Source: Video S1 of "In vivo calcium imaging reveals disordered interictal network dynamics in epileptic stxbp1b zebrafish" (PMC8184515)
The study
The authors image spontaneous brain activity in zebrafish larvae carrying a loss-of-function deletion in stxbp1b, a model of human STXBP1 epilepsy, and in wild-type siblings, at 5 to 7 days post fertilization. They study periods without seizure-like events, analysing mainly the optic tectum.

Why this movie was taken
It is the wild-type sibling example of whole-brain imaging; a separate movie shows a mutant. The file has no printed label, so its identity rests on file order. The larva is paralysed with pancuronium and held dorsal side up in agarose, with no drug added to alter brain activity. Neurons express the calcium sensor GCaMP6f under the neurod1 promoter (greyscale, brighter when calcium rises). Single-plane spinning disk confocal, 5x objective; the plane takes in telencephalon, optic tectum, cerebellum and hindbrain. Single neurons are not resolved. Acquired at 20 frames per second and played at 10x speed; the real interval between the frames of this file is not stated. One original pixel is 2.67 µm; no clock or scale bar is printed.

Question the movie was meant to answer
What spontaneous calcium activity, if any, occurs across the brain and in the optic tectum, where, how widely and for how long?

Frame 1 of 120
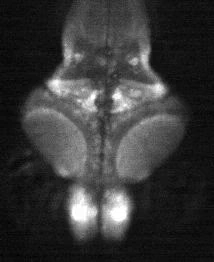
The system is the brain of a paralysed but awake zebrafish larva, which keeps generating its own activity without a drug. When neurons fire, calcium enters through voltage-gated channels and binds GCaMP6f; the sensor decays over hundreds of milliseconds, so it reports pooled bursts rather than single spikes. The paired telencephalic lobes lie at the front, then the two tectal hemispheres, the cerebellum as a transverse band, and the hindbrain behind. In each tectal half, a smooth oval neuropil, where retinal axons meet tectal dendrites, is bordered medially and caudally by a darker, grainier zone, probably the periventricular cell bodies. Stxbp1 proteins (Munc18-1) help SNAREs drive vesicle release; this presumed wild-type sibling shows how far activity spreads when stxbp1b is intact.

At this moment, the tectal neuropils are evenly dim, apart from a small brighter patch at the rostral tip of one, which could be a local event or uneven expression. The telencephalon is brightest, with a near-saturated core in each lobe, and the cerebellum is bright at its lateral corners and near the midline. One frame cannot separate calcium from the amount of neurod1-driven sensor or tissue thickness, so this is the reference for later change. No brain-wide, seizure-like brightening is evident.

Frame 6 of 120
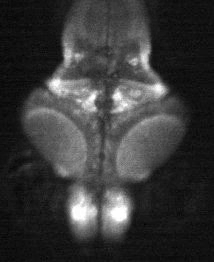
A small population at the rostral tip of the second tectal neuropil fires twice in quick succession and then quiets. Its GCaMP6f signal, flat at first, rises by about 40% in frame 2, starts to hold, then climbs to about 70% above baseline in frame 4 as the active patch extends slightly laterally. It halves by frame 5 and is near its start by 6. Fast rise and slower fall in a fixed place fit local calcium entry into neurites, although the unstated frame interval prevents timing the decay. The matching patch in the first tectum stays visible but softens, so it is probably partly activity on top of uneven expression, and the two sides do not peak together.

The burst stays at the tip, about 30 µm across, and the rest of both neuropils remains at baseline. In other work, tectal neurons fire spontaneously in topographically compact assemblies that survive removal of the eyes a few days earlier (PMC6021757); this probably resembles that. A patch this small could also be the arbor of one or a few neurons, and retinal terminals cannot be separated from tectal dendrites. The telencephalic cores shrink slightly, perhaps as forebrain activity subsides, while the cerebellum barely changes.

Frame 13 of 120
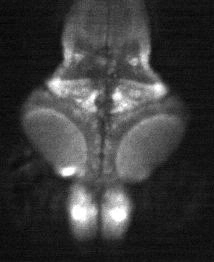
A population at the rostral tip of the first tectal neuropil fires a much stronger burst than the earlier one opposite. Its GCaMP6f signal stays a faint patch through frame 12, then jumps to near saturation by frame 13, with a weaker rise just medial to it. So abrupt a rise points to many neurites admitting calcium almost together, probably through recurrent excitation within a local assembly or shared retinal or pretectal input. A wave creeping across the neuropil would have to cross this patch within one frame.

The burst ends sharply within the neuropil and does not recruit the opposite tip, which had returned close to baseline. Inhibition may confine it, though this is a guess. In zebrafish, the rostral tectum maps frontal visual space, so a stray visual stimulus is also possible. The telencephalon and cerebellum show no comparable jump; a few spots beside the hindbrain midline look slightly brighter, too weakly to call linked.

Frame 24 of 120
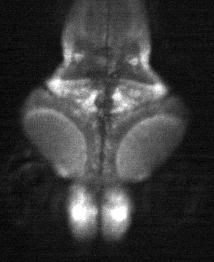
The rostral part of the first tectum fires again before its first burst has cleared, now through two separate populations. The burst at the tip fades by about half by frame 15 and two-thirds by 16, as channels close, calcium is pumped out and GCaMP6f releases it. In frame 17 the lateral edge of the tip jumps back to its earlier peak while its medial part barely rises, so probably only part of the first group re-fires. A rounder patch about 35 µm across lights up in the same frame, slightly caudal and medial, and reaches near saturation, making it as strong as the burst in frame 13. The tissue between them stays dimmer, which argues against a slow wave from the tip and favours shared input or a synaptic link between two local assemblies.

The new patch falls to a third by frame 19 and is gone by about 21, while the tip fades more slowly, leaving its faint lasting patch. That slower tail could mean a little continued firing at the tip. The opposite tectum shows only one faint spot near its lateral edge in frame 19. The hindbrain and cerebellum on the first tectum's side dim for a frame or so around 15 and recover at once, too briefly to read as silencing, so activity remains local and brief.

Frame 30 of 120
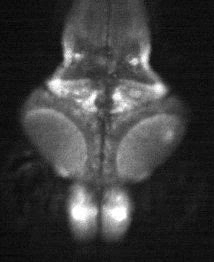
The second tectum fires in a new place, and small groups on both sides of the hindbrain become active in the same frame. Both neuropils stay near baseline through frame 29. A compact patch about 30 µm across then appears in the caudolateral neuropil by frame 30, more than doubling its local GCaMP6f signal, far from the rostral tip that was active earlier. No activity crosses the intervening neuropil, so the burst more likely starts locally or arrives through a focused input than spreads from the tip as a visible wave.

In other work, caudal tectum receives nasal retinal axons and represents visual space behind the animal (PMC7550190), so different parts of the map can become active independently. The opposite tectum has no matching burst.

The paired hindbrain groups, spots and strips at the lateral margins behind the cerebellum, rise together by roughly 10% while the tissue around them stays level. Such a focal, two-sided change looks like shared input or commissural coupling rather than a focus shift. Tectal neurons project to the hindbrain in zebrafish, so a link to the burst is possible, but one coincidence may be chance. The cerebellum and telencephalon show no clear event.

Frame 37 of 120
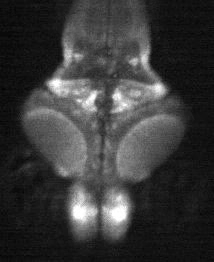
The second tectum switches activity from one end of its map to the other, then falls quiet. The caudolateral population keeps most of its GCaMP6f signal in frame 31, so firing probably continues, then loses about half per frame, to a half in 32, a fifth in 33 and a trace by 34, as calcium is cleared and the sensor releases it. In frame 32 the rostral tip lights up as a compact patch, where it fired near the start; it halves by 33 and is a trace by 34. The same site firing twice suggests a standing local assembly, or a fixed input, rather than random coincidence.

The neuropil between the two sites stays at baseline, so no visible wave links them. A long-range connection is possible, but a single pairing could be chance. The opposite rostral patch merely persists, without a matching burst.

The paired hindbrain groups sink back over several frames after their rise. The telencephalic cores begin to shrink on both sides at the end of the interval, as forebrain activity dips, while the cerebellum shows no clear event. By frame 37 both neuropils are nearly silent, so quiet gaps separate these brief bursts.

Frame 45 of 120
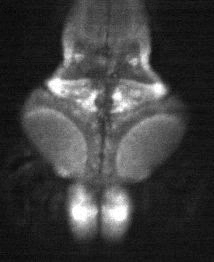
The tectum stays almost silent while the cerebellum becomes active twice, the second time together with the hindbrain. The first tectum shows only a faint burst in its lateral neuropil in frame 40, gone within a few frames, and the second stays at baseline.

GCaMP6f signal rises at both lateral corners of the cerebellum in frame 39 and is back by 40. In the same frame the telencephalic core on the first tectum's side recovers from its dip, while the other lags. In frame 45 the cerebellum rises more strongly, by about 15% at the corner on the first tectum's side and 11% at the other, with less change beside the midline, and the hindbrain behind it brightens too. In zebrafish, neurod1 marks the granule-cell lineage, and the lateral granule cells form the eminentia granularis, a vestibular part of the cerebellum (PMC10368569); the bright corners probably include it. Shared mossy-fibre input could produce the bilateral rise, perhaps linked to a motor command that paralysis hides.

Both tectal neuropils hold level as the cerebellum rises, so a brightness shift across the whole brain is unlikely, though a small focus change remains possible.

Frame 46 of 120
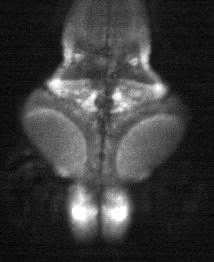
The cerebellum is already relaxing after its bilateral rise. GCaMP6f signal loses about two-thirds of the rise at the lateral corner on the first tectum's side and most of it at the other, and the groups flanking the midline return to their earlier level. The tectal neuropils and telencephalic cores hold nearly steady as the cerebellum dims, so a brightness shift across the whole brain is a less likely cause.

A rise within one frame and so quick a fall would fit a brief, shared drive to granule cells on both sides, followed by calcium clearance. The change is modest, however, so it remains a probable cerebellar transient rather than a proven one.

The hindbrain behind the cerebellum keeps its raised signal for this frame, so its neurons may stay active slightly longer, though its change is close to its usual fluctuation. Neither tectum fires a compact burst, and the first keeps only its faint rostral patch. The cerebellar change therefore has no visible tectal counterpart here.

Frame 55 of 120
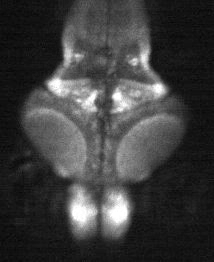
The tectum breaks its silence with a few weak, brief bursts, each in a different place, and the cerebellum then begins to build up activity. A small population in the lateral neuropil of the first tectum fires in frame 47, where a fainter burst occurred around frame 40, and has mostly faded by 49. A more diffuse patch inside the rostral neuropil of the second tectum is active in 49 and 50, and a compact spot at that tectum's lateral edge fires in 51 and halves by 52. This last spot is dim in absolute terms but nearly doubles its local signal and decays like the other bursts, so it is probably real. By frame 55 both neuropils are back near baseline, apart from the persistent rostral patch of the first.

More of the map can therefore host spontaneous activity. The low signal suggests fewer active neurites or fewer spikes. No visible front links the sites, so separate local bursts fit better than a travelling wave.

The hindbrain group on the second tectum's side brightens in frame 53, its partner less. In frames 54 and 55 GCaMP6f signal climbs at both lateral corners of the cerebellum, by nearly a tenth, and the telencephalic core on the second tectum's side broadens, so granule cells and forebrain neurons become more active while the tectum is quiet.

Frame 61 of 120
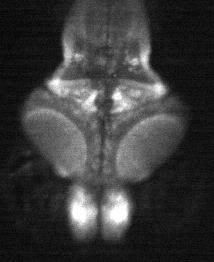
The cerebellum and hindbrain reach a shared peak and fall back before the second tectum fires another local burst. In frame 56 GCaMP6f signal stands about 17% above its usual level at the cerebellar corner on the first tectum's side, 15% at the other and 17% in the hindbrain, and the telencephalic core on the second tectum's side is broad. Both neuropils stay almost level, so this is not a uniform brightness change. The cerebellum returns close to its usual level by about frame 58 on both sides, the hindbrain a frame or two later. A build-up and fall on both sides fits a shared drive to granule cells and hindbrain neurons, perhaps a motor command hidden by paralysis. Discrete hindbrain spots stay bright through about frame 58; active cells or a slight focus shift could explain them.

A small population inside the second tectum's rostral neuropil, just caudal to the tip, begins to brighten in frame 58, peaks in 59 as a compact core, halves by 60 and is faint by 61. It lies within one patch-width of the diffuse burst around frame 49, so the same assembly or input may be active again, more strongly. It comes as the cerebellar event ends, and nothing visible links them. The first tectum has no matching event, only its lasting rostral patch.

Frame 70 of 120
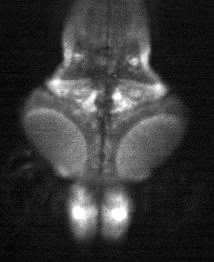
Paired hindbrain groups fire together while the tectum is nearly silent. In frame 68 the groups at the lateral margins behind the cerebellum brighten on both sides, by about a quarter on the second tectum's side and less on the other. GCaMP6f then fades over about three frames on the stronger side and within one on the weaker. These are the groups that rose around frame 30. The surrounding hindbrain and the cerebellum stay level, so this is a focal, two-sided transient, probably driven by shared input or a commissural link, rather than a focus change.

Neither neuropil shows a clear compact burst. The first tectum has only a weak spot at its lateral edge in frames 65 and 66, near where it fired around frames 40 and 47, and the second a fainter flicker in 66. The first tectum keeps its rostral patch; a patch this long-lasting is more likely uneven sensor expression with some weak activity than one prolonged burst.

The telencephalon becomes less active on both sides. Its near-saturated cores shrink unevenly, recovering a little around frame 69, and are smaller by frame 70. Shared input or commissural coupling could make the two lobes wane together, but this is a guess, and saturation exaggerates changes in core size.

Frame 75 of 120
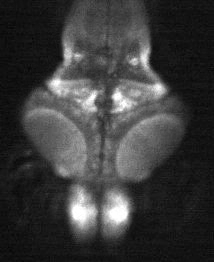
Both tecta now fire local bursts together, the first clear pairing across the midline in this movie. Both neuropils are quiet through frame 71. In 72 a compact population lights up near the middle of the second neuropil, roughly doubling its local signal, with a fainter extension caudally and medially, while a smaller one brightens in the lateral part of the first, just caudal to its lasting rostral patch.

The second tectum's burst peaks at once and then loses about half its GCaMP6f signal per frame. The first's goes on rising to peak in 73, with a slight brightening of the rostral patch, and only then falls, so its neurites probably start later or keep firing longer. Both are nearly back to baseline by 75.

The two sites occupy different parts of the map, so this is not a mirror-image event. Shared input or a connection between the tecta could time them together. In other work, intertectal neurons that join the two sides are inhibitory (PMC6884480), so they would not simply pass excitation across, and one pairing may be chance. The surrounding neuropil is not recruited into a wide wave.

The telencephalic cores regain some size by frame 75, fitting their continuing fluctuation, while cerebellum and hindbrain show no matching burst.

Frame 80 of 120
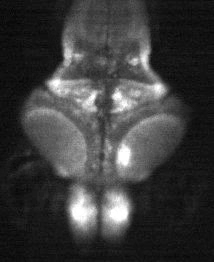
The second tectum fires its strongest burst so far, from a population at the medial edge of its rostral neuropil. Both neuropils rest through frame 78; GCaMP6f brightens faintly at this edge in 79, then nears saturation in a compact, sharply bounded patch by 80. A weak lead followed by a jump fits a few neurites firing first and recurrent excitation then recruiting the local assembly, although a growing shared input would look similar.

Beside the patch, a few spots in the presumed periventricular cell-body zone also brighten in frame 80. If they are somata of the same assembly, tectal neurons are firing and the signal is not only in retinal terminals; scattered light from the patch could contribute.

In zebrafish, medial tectum represents upper visual space, so another part of the map is active. Even this intense burst leaves the surrounding neuropil and the opposite tectum near baseline, so strength does not bring visible spread. The telencephalon and cerebellum show no comparable jump.

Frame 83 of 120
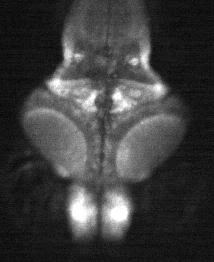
The second tectum's strong burst holds for a frame and then dies away in place. At its medial rostral edge GCaMP6f is still near its peak in frame 81, so firing probably continues, then falls to a half in 82 and about a quarter in 83. Because the patch dims and shrinks without moving, the assembly has probably stopped firing while calcium is cleared and the sensor releases it. No neighbouring neuropil lights up in turn, so even this burst leaves no visible wave.

The nearby periventricular spots fade along with the patch, slightly faster, and are back near their usual level by 83. Their shared timing and their separation from the patch by dimmer tissue fit cell bodies of the same assembly, although light scattered from the patch may add to them.

In frame 81 the paired hindbrain groups brighten on both sides, about a quarter on the second tectum's side and somewhat less on the other, then fade over the next frames. They follow the tectal peak by one frame. Tectal neurons project to the hindbrain in zebrafish, so the tectum could have driven them, but the same groups also rose around frame 68 without a strong tectal burst, so shared input or chance remains possible. The telencephalic cores broaden modestly, and the cerebellum stays steady.

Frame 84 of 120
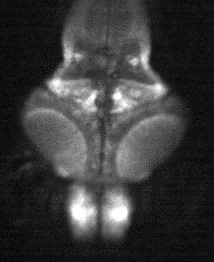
The second tectum's assembly is close to rest, and a weak burst appears in the first tectum. The GCaMP6f signal left at the second tectum's medial rostral edge sinks to about a sixth of its peak, leaving only a slightly brighter margin. The tail ends where the burst began, which fits calcium clearance and sensor release in the same neurites and again shows no handover to neighbouring tissue.

In the first tectum, a small area inside the rostrolateral neuropil, caudal to the lasting tip patch, brightens by about a fifth. The change is compact and exceeds the usual flicker there, so it is probably a weak local burst, close to the site that fired in frames 72 and 73. A few active neurites, or a few spikes, would be enough to produce it.

The near-saturated cores of both telencephalic lobes shrink together, reversing their recent broadening, so forebrain activity probably wanes on both sides, although saturation makes core size a rough guide. The cerebellum and hindbrain show no clear event.

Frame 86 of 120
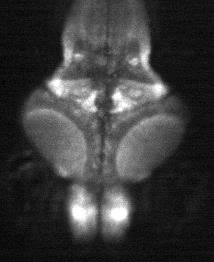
The cerebellum and hindbrain become active together again on both sides, while the tectum stays quiet. GCaMP6f signal is level or slightly lower through frame 85, then rises by 86 at both lateral corners of the cerebellum by about a tenth, and less in the groups flanking the midline. The hindbrain behind it rises proportionally more, by roughly a fifth. This repeats the distribution seen at frames 45 and 56, which strengthens the case for a recurring drive shared by granule cells and hindbrain neurons. In zebrafish some mossy fibres come from hindbrain nuclei, so the hindbrain could feed the cerebellum, or both could follow one command. Whether it accompanies a motor command cannot be told in a paralysed larva.

The tectal neuropils change by only a few percent and the telencephalic cores shrink slightly, so a uniform brightness change cannot explain the rise.

The faint area inside the first tectum's rostrolateral neuropil has faded, as a weak burst would. At the second tectum's medial edge a slight residue of the strong burst remains, which suggests slow calcium clearance or a little continued firing.

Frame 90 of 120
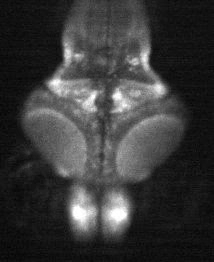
The cerebellum and hindbrain relax from their third shared rise. GCaMP6f signal stays high in frame 87, then falls by 88 at both lateral corners of the cerebellum and in the groups flanking the midline, reaching or passing below the level before the rise by 90. The hindbrain falls in parallel, most steeply between 87 and 88. A rise within one frame followed by a fall over two or three fits a brief shared drive to granule cells and hindbrain neurons, then waning firing and calcium clearance. The repeat makes a recurring transient more likely, although a slow focus drift could add to the fall.

As the rest of the hindbrain dims, the paired strips at its lateral margins brighten instead, on the second tectum's side in frame 88 and on the first's in 89. These belong to the groups that rose in frames 68 and 81, so they seem to follow a drive of their own, separate from the one that moves the cerebellum.

Both tectal neuropils stay near baseline, with only the first's lasting rostral patch and the last trace of the strong burst at the second's medial edge, so the transient again has no visible tectal counterpart. The telencephalic cores shrink a little further.

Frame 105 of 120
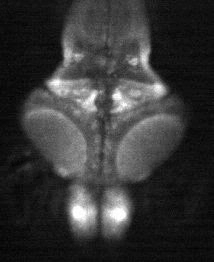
The tectum stays nearly quiet, with only weak local activity. A small population in the lateral part of the first tectum's rostral neuropil fires in frame 92, raising its GCaMP6f signal by about 40% locally, and is mostly gone by 93 or 94. A fainter rise close by occurs in 99. Both lie near the site active in frames 72 and 73, so the same assembly or its neighbours may be involved at low strength. The second tectum shows no clear burst. After the strong burst around frame 80, depressed synapses or lingering inhibition could lower excitability, but chance spacing of rare events would look the same. The first tectum's lasting rostral patch dims slightly and recovers, within its usual flicker.

The telencephalon becomes less active on both sides. Its cores remain near-saturated at their centres but shrink around frame 97 and stay smaller, so the forebrain's high signal is lower than in any earlier part of the movie, although a slow focus change could contribute.

The cerebellum sits slightly below its earlier level, recovering a little by about frame 100, without another bilateral rise, and the paired hindbrain groups stay near baseline.

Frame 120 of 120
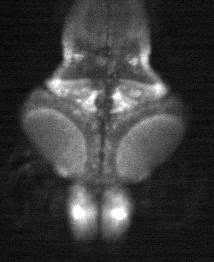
The first tectum fires two more strong, brief bursts. A compact, slightly elongated population in the lateral neuropil, about midway along its length and close to the weak bursts of frames 40 and 47, doubles its local GCaMP6f signal in frame 107, then loses about half per frame and is a trace by 110. In frame 114 a second population fires in the rostrolateral neuropil, by about 80%, halves in 115 and has faded by 117. It lies where this tectum fired in frames 72 and 73, so the same assembly or input is probably active again. The tissue between the two sites stays at baseline, which favours separate sources over a wave. The tip patch lasts to the end, mostly consistent with uneven sensor expression.

The hindbrain group on the second tectum's side brightens slightly in frame 114 and both sides again in 116, too weakly to link to the burst. The second tectum stays quiet, the cerebellum holds steady, and the telencephalic cores remain small. Across the movie, tectal activity is sparse, local and usually one-sided, lasting a few frames, with no brain-wide event; cerebellum and hindbrain rise together separately. Recurrent excitation may build each burst and inhibition may confine it, but this movie tests neither.

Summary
Neurons in this awake, paralysed larva generate activity without a drug. Firing admits calcium, which GCaMP6f reports as pooled bursts. In the tectum, compact patches of neuropil, where retinal axons meet tectal dendrites, fire and then quiet in place. The first tectum fires at its rostral tip (frame 13), at two rostral sites (17), in lateral neuropil (47, 107) and rostrolaterally (72–73, 92, 114). The second fires at its rostral tip (2–5, 32), caudolaterally (30), in rostral neuropil (49, 59), at its lateral edge (51) and near its middle (72). The largest burst fills its medial edge in 80 and fades over several frames. The cerebellum and hindbrain rise together on both sides at 45, 56 and 86, paired lateral hindbrain groups brighten at 30, 68 and 81, and the telencephalic cores fluctuate and end smaller. Recurrent excitation or shared input may build each burst and inhibition may confine it; neither is tested.

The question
The movie largely answers it. Spontaneous activity occurs, and in the tectum it is sparse, local and usually one-sided. Most patches are 25–35 µm across; the one in frame 80 is about 35 by 56 µm. Each rises within one or two frames, some hold for a frame, then lose roughly half their signal per frame. No wave or brain-wide event is seen. A patch could be an assembly or the arbor of one or a few neurons, which this resolution cannot separate. Outside the tectum, the shared cerebellar and hindbrain rises (about 8–23%) and the focal hindbrain pairs are probable activity; telencephalic changes are less certain. Duration in seconds is unknown because the frame interval is unstated. One presumed wild-type larva cannot show what stxbp1b loss changes.

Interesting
1. Some tectal sites fire again: the second tectum's rostral tip (2–5, 32) and rostral neuropil (49, 59), and the first's rostrolateral neuropil (72–73, 114) and lateral neuropil (40, 47, perhaps 107). This could mean standing assemblies or fixed inputs; in other work, tectal assemblies persist after recent eye removal (PMC6021757). Confidence is moderate for the tip and the rostrolateral site, low for the others. Long cellular-resolution recordings, compared with shuffled event positions and repeated after eye removal, would test it.

2. The cerebellum and hindbrain rise together on both sides at 45, 56 and 86 while the tectal neuropil barely changes. Shared drive, perhaps tied to hidden motor commands, could explain this. Confidence is moderate for the events, low for the cause, because focus shifts could contribute. Fictive-swim recordings from motor nerves, with a calcium-insensitive reference fluorophore, would test it.

3. Small paired hindbrain groups brighten in the same frame on both sides at 30, 68 and 81, stronger on one side in the last two. At 30 and 81 this falls in or just after a tectal burst, but at 68 it does not, so tectal output, shared input and chance all remain open. Confidence is moderate for the pairing, low for a tectal link. Stimulating one tectal site while imaging these groups would test it.

